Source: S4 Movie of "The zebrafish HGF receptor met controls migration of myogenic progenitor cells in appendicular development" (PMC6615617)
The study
The authors made met mutant zebrafish with CRISPR/Cas9 and compared them with wild-type siblings, to test what met does in muscle progenitors that leave the anteriormost somites, including those destined for the pectoral fin, the sternohyoideus and the posterior hypaxial muscle.

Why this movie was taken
It is the later part of the wild-type reference (an earlier movie ends at 48 hpf), for comparison with mutant movies. A living, sedated wild-type embryo carrying pax3a:EGFP (green) was mounted in agarose. The transgene reports pax3a expression and is used here as a marker of migratory muscle progenitors. Single panel; a z-stack was taken every 45 min, from 48 to 72 hpf (33 frames). No clock, scale bar or labels appear in the frames. The related still images are lateral views; the orientation of this movie is not stated, and the frames do not say which green group is which.

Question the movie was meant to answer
What do pax3a:EGFP-positive cells and cell groups do in a wild-type embryo between 48 and 72 hpf, in position, shape, extent and brightness?

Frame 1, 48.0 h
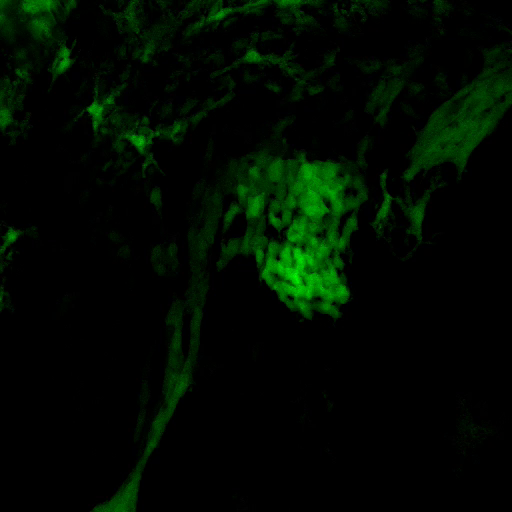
In this wild-type embryo, muscle progenitors that left the anteriormost somites appear to have already reached their targets and are now at different stages of building muscle. In zebrafish, such cells express pax3a and migrate to the pectoral fin, the sternohyoideus and the posterior hypaxial muscle. Met, the receptor for HGF, is a candidate for controlling their departure or travel, so this movie sets the normal course against which mutants will be judged.

The groups are unlabelled, but position and form suggest identities. The compact central mass, probably the pectoral fin muscle progenitors, holds many short, closely packed cells with the strongest pax3a:EGFP signal, as expected of cells not yet elongated into fibres. The long, dimmer strand beside it, which splits and rejoins before widening at its far end, is probably the sternohyoideus. The broad sheet of aligned, elongated cells on the fin's other side is probably the posterior hypaxial muscle. Their weaker signal may mean that pax3a falls as cells differentiate, though stable EGFP can outlast transcription and depth also dims it.

The scattered branched cells look unlike muscle; they are probably neural-crest-derived pigment cells, a lineage that also expresses pax3a, and should not be counted as migrating muscle progenitors.

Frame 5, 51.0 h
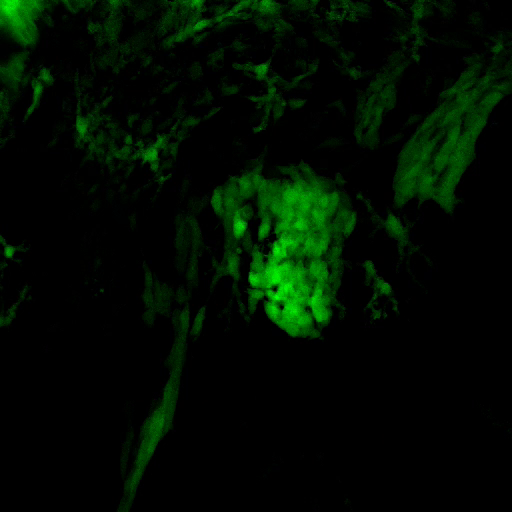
The muscle groups are now growing in place rather than being founded, and the posterior hypaxial muscle changes most. Its free edge advances steadily into the empty space ahead, farther than the modest shift shared by neighbouring tissue, which suggests real extension. Dark gaps now separate its aligned cells, probably as they elongate into distinct fibres, and short points at the front look like protrusions. A smaller, parallel strand beside it also becomes more distinct.

The presumed fin mass lengthens only slightly at its distal end. Its cells stay short, packed and strongly pax3a:EGFP-positive, so they still look like progenitors, while some looser cells on the side facing the sternohyoideus stretch out thin processes.

The sternohyoideus remains a continuous dim strand; its wide end leaves view, probably through drift, so its growth cannot be judged.

Two branched cells between fin and hypaxial sheet keep remodelling their arms, and one travels well ahead of the sheet. Such independent crawling fits pigment cells, though lineage is unproven.

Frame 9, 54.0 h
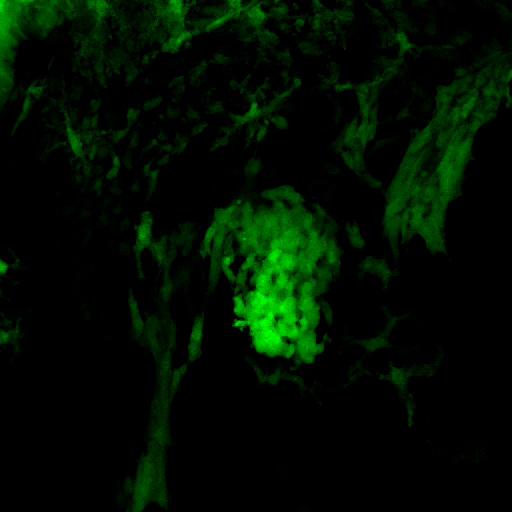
The presumed fin muscle mass is becoming regionally different rather than larger. It shifts with surrounding tissue at nearly constant length, while pax3a:EGFP rises by roughly a tenth to a fifth in its outer half and stays level near its base. The outer cells, rounded and separated by dark gaps, are probably still making or accumulating reporter; the hypaxial sheet's average signal does not rise with them, so a general imaging change is unlikely. Bright fragments appear on the side facing the sternohyoideus around 53.2 h, where a bright cell had sat, and are mostly gone by 54 h; a cell probably died and was cleared.

Elongated cells now form a thin chain from that corner toward the sternohyoideus, whose broad far portion moves farther outward and ends in a fork, suggesting extension. The hypaxial front again outruns the fin's shift, its fibres drawn into points, and the smaller parallel strand sends a tapered end almost to the main sheet's edge.

One process-bearing cell I grouped with the fin muscle instead crawls around the fin's distal tip, so it is more likely a pigment cell. The branched cells on the other side also advance and spread their arms.

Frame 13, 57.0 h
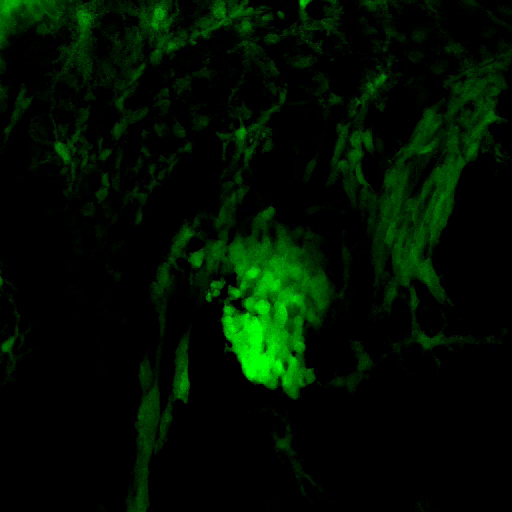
The hypaxial muscle keeps lengthening. Its front advances about 1.5 times as far as the fin tip, its aligned cells draw out into slender bundles, and tapered points lead. The tapered end of the smaller parallel strand now meets the main sheet's edge from about 54.8 h, at least in projection. A branched cell that was well ahead crawls back toward the advancing front, and from about 55.5 to 56 h its arms seem to touch it; a projection cannot prove contact.

The presumed fin mass gains no length, yet its contrast sharpens because pax3a:EGFP keeps rising in distal cells facing the sternohyoideus, while proximal and hypaxial-side cells hold their earlier, lower signal and look blurred, probably because they lie deeper. On the sternohyoideus side, cells round up and separate, and small bright bodies lie apart by 57 h, perhaps from another dying cell.

The sternohyoideus now parts from the fin base: its near end, continuous to that level at 55.5 h, sits well outward by 56.2 h, leaving only a thin link at 57 h. Its trailing cells have probably moved away toward the ventral target, though fading or depth could hide some. The chain I described toward it also loses its link to the fin, leaving one spindle-shaped cell. The branched cell at the fin tip crawls well ahead, supporting pigment identity.

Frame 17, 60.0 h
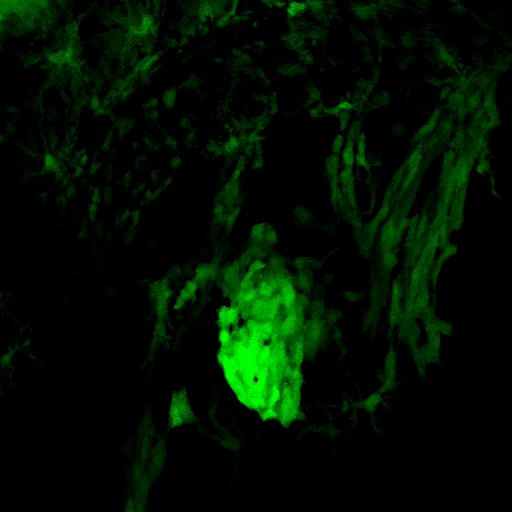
The hypaxial muscle is still extending and is now resolving into separate bundles. Its front advances more than twice as far as the fin tip, ends in blunt, pointed lobes, and dark gaps widen between its long strands. The smaller parallel strand now forms slender files of cells converging on it, consistent with continued elongation and alignment.

The presumed fin mass lengthens slightly. Its strongly pax3a:EGFP-positive distal cells pack more closely, and some now look elongated along the fin, perhaps as myocyte differentiation begins. The dim, blurred hypaxial side becomes distinct from the sharp cells; it may be a deeper second layer, since fin muscle normally forms two opposing masses.

The small bodies beside the fin vanish by 58.5 h, fitting clearance of debris, whereas a nearby cell rounds up and then elongates again, so it survived. The spindle-shaped cell shortens and broadens, weakening my myocyte reading. The branched cell ahead of the hypaxial muscle crawls toward the fin tip, while the one beyond the tip turns toward the sternohyoideus, unlike the directed muscle front.

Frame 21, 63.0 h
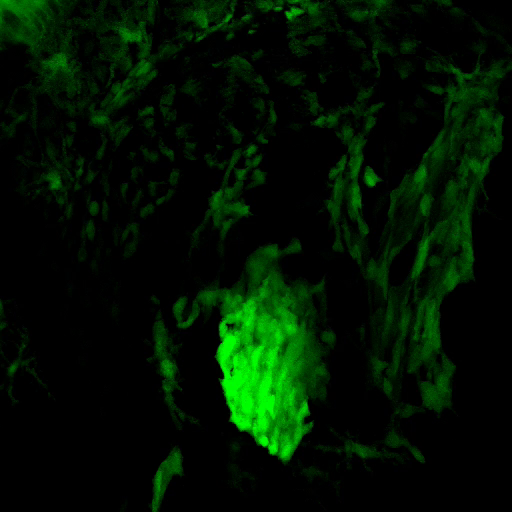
The presumed fin muscle is becoming visibly organised into aligned cells. Its strongly pax3a:EGFP-positive distal cells, still mostly a compact mass at 60 h, become parallel spindles running along the fin, separated by narrow dark lines and clearest at 62.2 to 63 h. Proximal cells stay shorter and dimmer, so alignment is most evident distally. The mass lengthens by about 14%, and its sternohyoideus-facing side brightens further. Zebrafish fin muscle masses already contain myofibrils near 46 hpf (PMC6155031), so this probably shows elongation and ordering of muscle cells rather than the onset of differentiation.

The hypaxial front outruns the fin tip only slightly now, but still moves at least four times as far as the adjacent flank, so the muscle is growing. A slender, fainter strand persists ahead of its broad front while the branched cell moves toward the fin tip; the strand is aligned with the muscle and may be its leading fibre.

On the other side, the last of the sternohyoideus strand moves outward and drops out of view by about 62.2 h. The spindle-shaped cell elongates and follows the same route, so it may be a trailing muscle cell. A bristly, branched cell remains beside the fin, separated from that strand, and is more likely a motile non-muscle cell.

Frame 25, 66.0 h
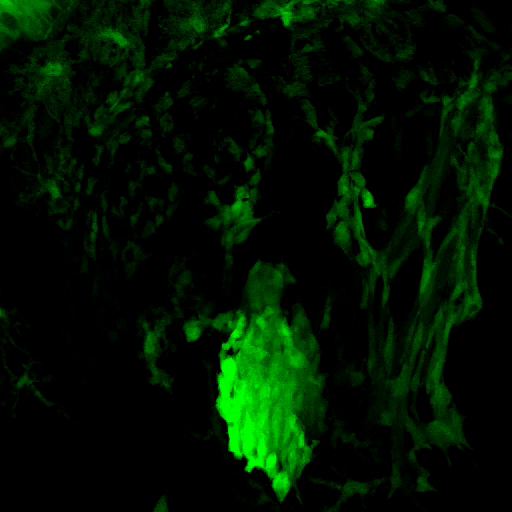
The presumed fin muscle is organising into long parallel myocytes. The aligned spindles of 63 h now form straight, narrow columns through much of the mass, reaching closer to its base. The mass lengthens by a little under a tenth, partly because one strongly pax3a:EGFP-positive cell juts from the tip from about 64.5 h. Signal stays strongest along the sternohyoideus-facing edge and falls modestly in the central columns, perhaps because the reporter is fading or the cells lie deeper. The dim hypaxial side gains its own tapered outline, strengthening the idea of a second, opposing muscle layer.

The hypaxial muscle advances about as far as the fin tip but roughly four times as far as the adjacent flank, so most of this is extension rather than shared drift. Its composition is changing: broad strands grow dim but remain visible, while thin, brighter cells stand out along their edges and real gaps open between them. The broad strands are probably elongating fibres losing reporter. One such faint strand now projects well beyond the brighter front.

The bristly cell beside the fin shortens into an irregular, branched form, again unlike a fibre. The spindle-shaped cell nearly leaves view. Between fin base and somites, a file of cells gathers into an irregular cluster, of unknown identity.

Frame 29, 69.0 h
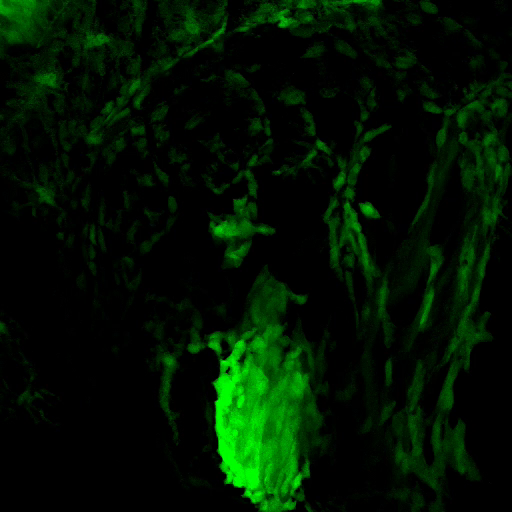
The presumed fin muscle keeps maturing into an aligned sheet of myocytes. Its central columns become longer and smoother, and its distal margin advances until it meets the edge of view, so further lengthening will be hard to judge. Short, strongly pax3a:EGFP-positive cells persist along the tip and sternohyoideus-facing edge, perhaps less differentiated cells. The dim cap at the base sharpens to a point and sends a thin arm toward the hypaxial side.

The hypaxial muscle is still extending: its bright front advances about three to five times as far as its own upper end and flank. The contrast within it deepens. Broad, faintly striped strands, clearly above the empty background, lie where a brighter sheet had been, and thin, brighter cells run along them, so the muscle has not simply broken into thin bundles. Fibres losing reporter beside cells that retain it is the likely reading, though depth could contribute. Cells in the smaller converging strand, still plump at 67.5 h, stretch into tapered spindles by 69 h, as expected of differentiating myocytes. A bright cell beside them detaches, rounds up and then becomes angular without visible division.

The irregular cell beside the fin becomes spidery, then extends a long outward process, supporting its reading as a motile, non-muscle cell.

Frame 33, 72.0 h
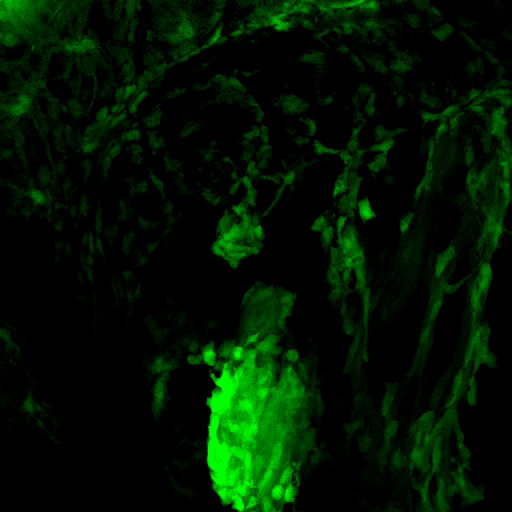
By 72 h this wild-type embryo has kept its separate muscle groups in view and is refining them in place; no new stream of muscle progenitors is evident from the somites. The presumed fin muscle keeps its oblong form and shifts slightly outward and toward the sternohyoideus side. Its columns remain, but become more oblique and uneven. Rounded, pax3a:EGFP-positive cells stand out at its base and tip, perhaps undifferentiated progenitors or cells loosening from the mass; division or death is not resolved.

The hypaxial muscle still gains some length beyond the flank's small shift, but its front nears the edge of view, so its final extent cannot be judged. It now consists of broad, very faint, striped strands lined by slender, much brighter cells, consistent with maturing fibres beside cells that keep the reporter. The smaller strand thickens midway, and its slender end still lies against one of these faint strands in projection.

The dim cap at the fin base broadens from a point to a blunt sheet as its arm is absorbed; whether it is muscle or another spreading cell is unclear. The separate dim layer along the fin's hypaxial side persists. The cluster between fin and somites becomes compact. The spidery cell withdraws its long process, again unlike a fibre.

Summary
Migratory muscle progenitors leave the anterior somites and build muscle at distant sites. At 48 h this wild-type embryo already had three main pax3a:EGFP-positive groups: a compact presumed fin mass, a long, dim presumed sternohyoideus, and a presumed posterior hypaxial sheet. Their identities rest on form and position. The earlier wild-type movie, which ends with the same arrangement of cells, supports them: the strand comes from the foremost stream and the sheet arrives separately from behind.

The hypaxial front moved about three times as far as the flank, or more, in every interval, so the muscle truly extended. From about 60 h its broad strands dimmed without disappearing, while thin, bright cells remained along them.

The fin mass first brightened without lengthening. Its outer signal rose by more than half by 60 to 63 h, while the base stayed level. Its packed cells then lined up as spindles by 63 h and columns by 66 h, and the mass lengthened by about a quarter before reaching the edge of view. Since fin muscle contains myofibrils near 46 hpf (PMC6155031), this is probably muscle ordering and growth rather than first differentiation. The sternohyoideus parted from the fin base near 56 h and left view by about 62 h. Branched cells crawled independently and were probably pigment-lineage cells.

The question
The movie answers the question partly. In the wild type, separate groups persist and reorganise, with no obvious new muscle stream from the somites. The hypaxial muscle extends throughout (48 to 72 h) and changes from an even sheet to faint, broad strands lined by brighter cells (60 to 72 h). The fin mass moves outward, brightens chiefly in its outer part and along the sternohyoideus side (48 to 63 h), and converts from packed cells to aligned columns (60 to 66 h). The sternohyoideus moves outward as a strand, its near end withdrawing from the fin, so only its departure is recorded. EGFP stability and depth prevent reading brightness as current pax3a expression. Unlabelled groups and the view limit prevent firm identities and final lengths. This movie alone cannot show what met does.

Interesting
1. Cells between the fin base and the somites gather from a loose file (60 h) into an irregular cluster (66 h) and a compact group (72 h), separate from the fin. They might form a shoulder muscle or a crest-derived structure. The gathering is fairly clear, the identity unknown. Photoconversion with muscle and neural crest markers would test it.

2. Thin, bright cells lie along broad, faint hypaxial strands at 66 to 72 h. The dim share of the muscle's area grows from about a fifth at 48 h to over half at 72 h, while the brightest cells keep their signal. They may be reserve progenitors beside differentiated fibres. Confidence is fairly high in the contrast but low in the role. Pax7 and myosin staining, with single-cell tracing, would test it.

3. The fin's sternohyoideus-facing edge roughly doubles in signal, overtakes the centre at about 60 h and stays brightest to 72 h, while the central columns fade slightly after 63 h. This may mark less differentiated cells, but tilt or depth could contribute; confidence is low to moderate. Imaging from a second angle, pax3a transcript detection and a myosin reporter would separate these explanations.

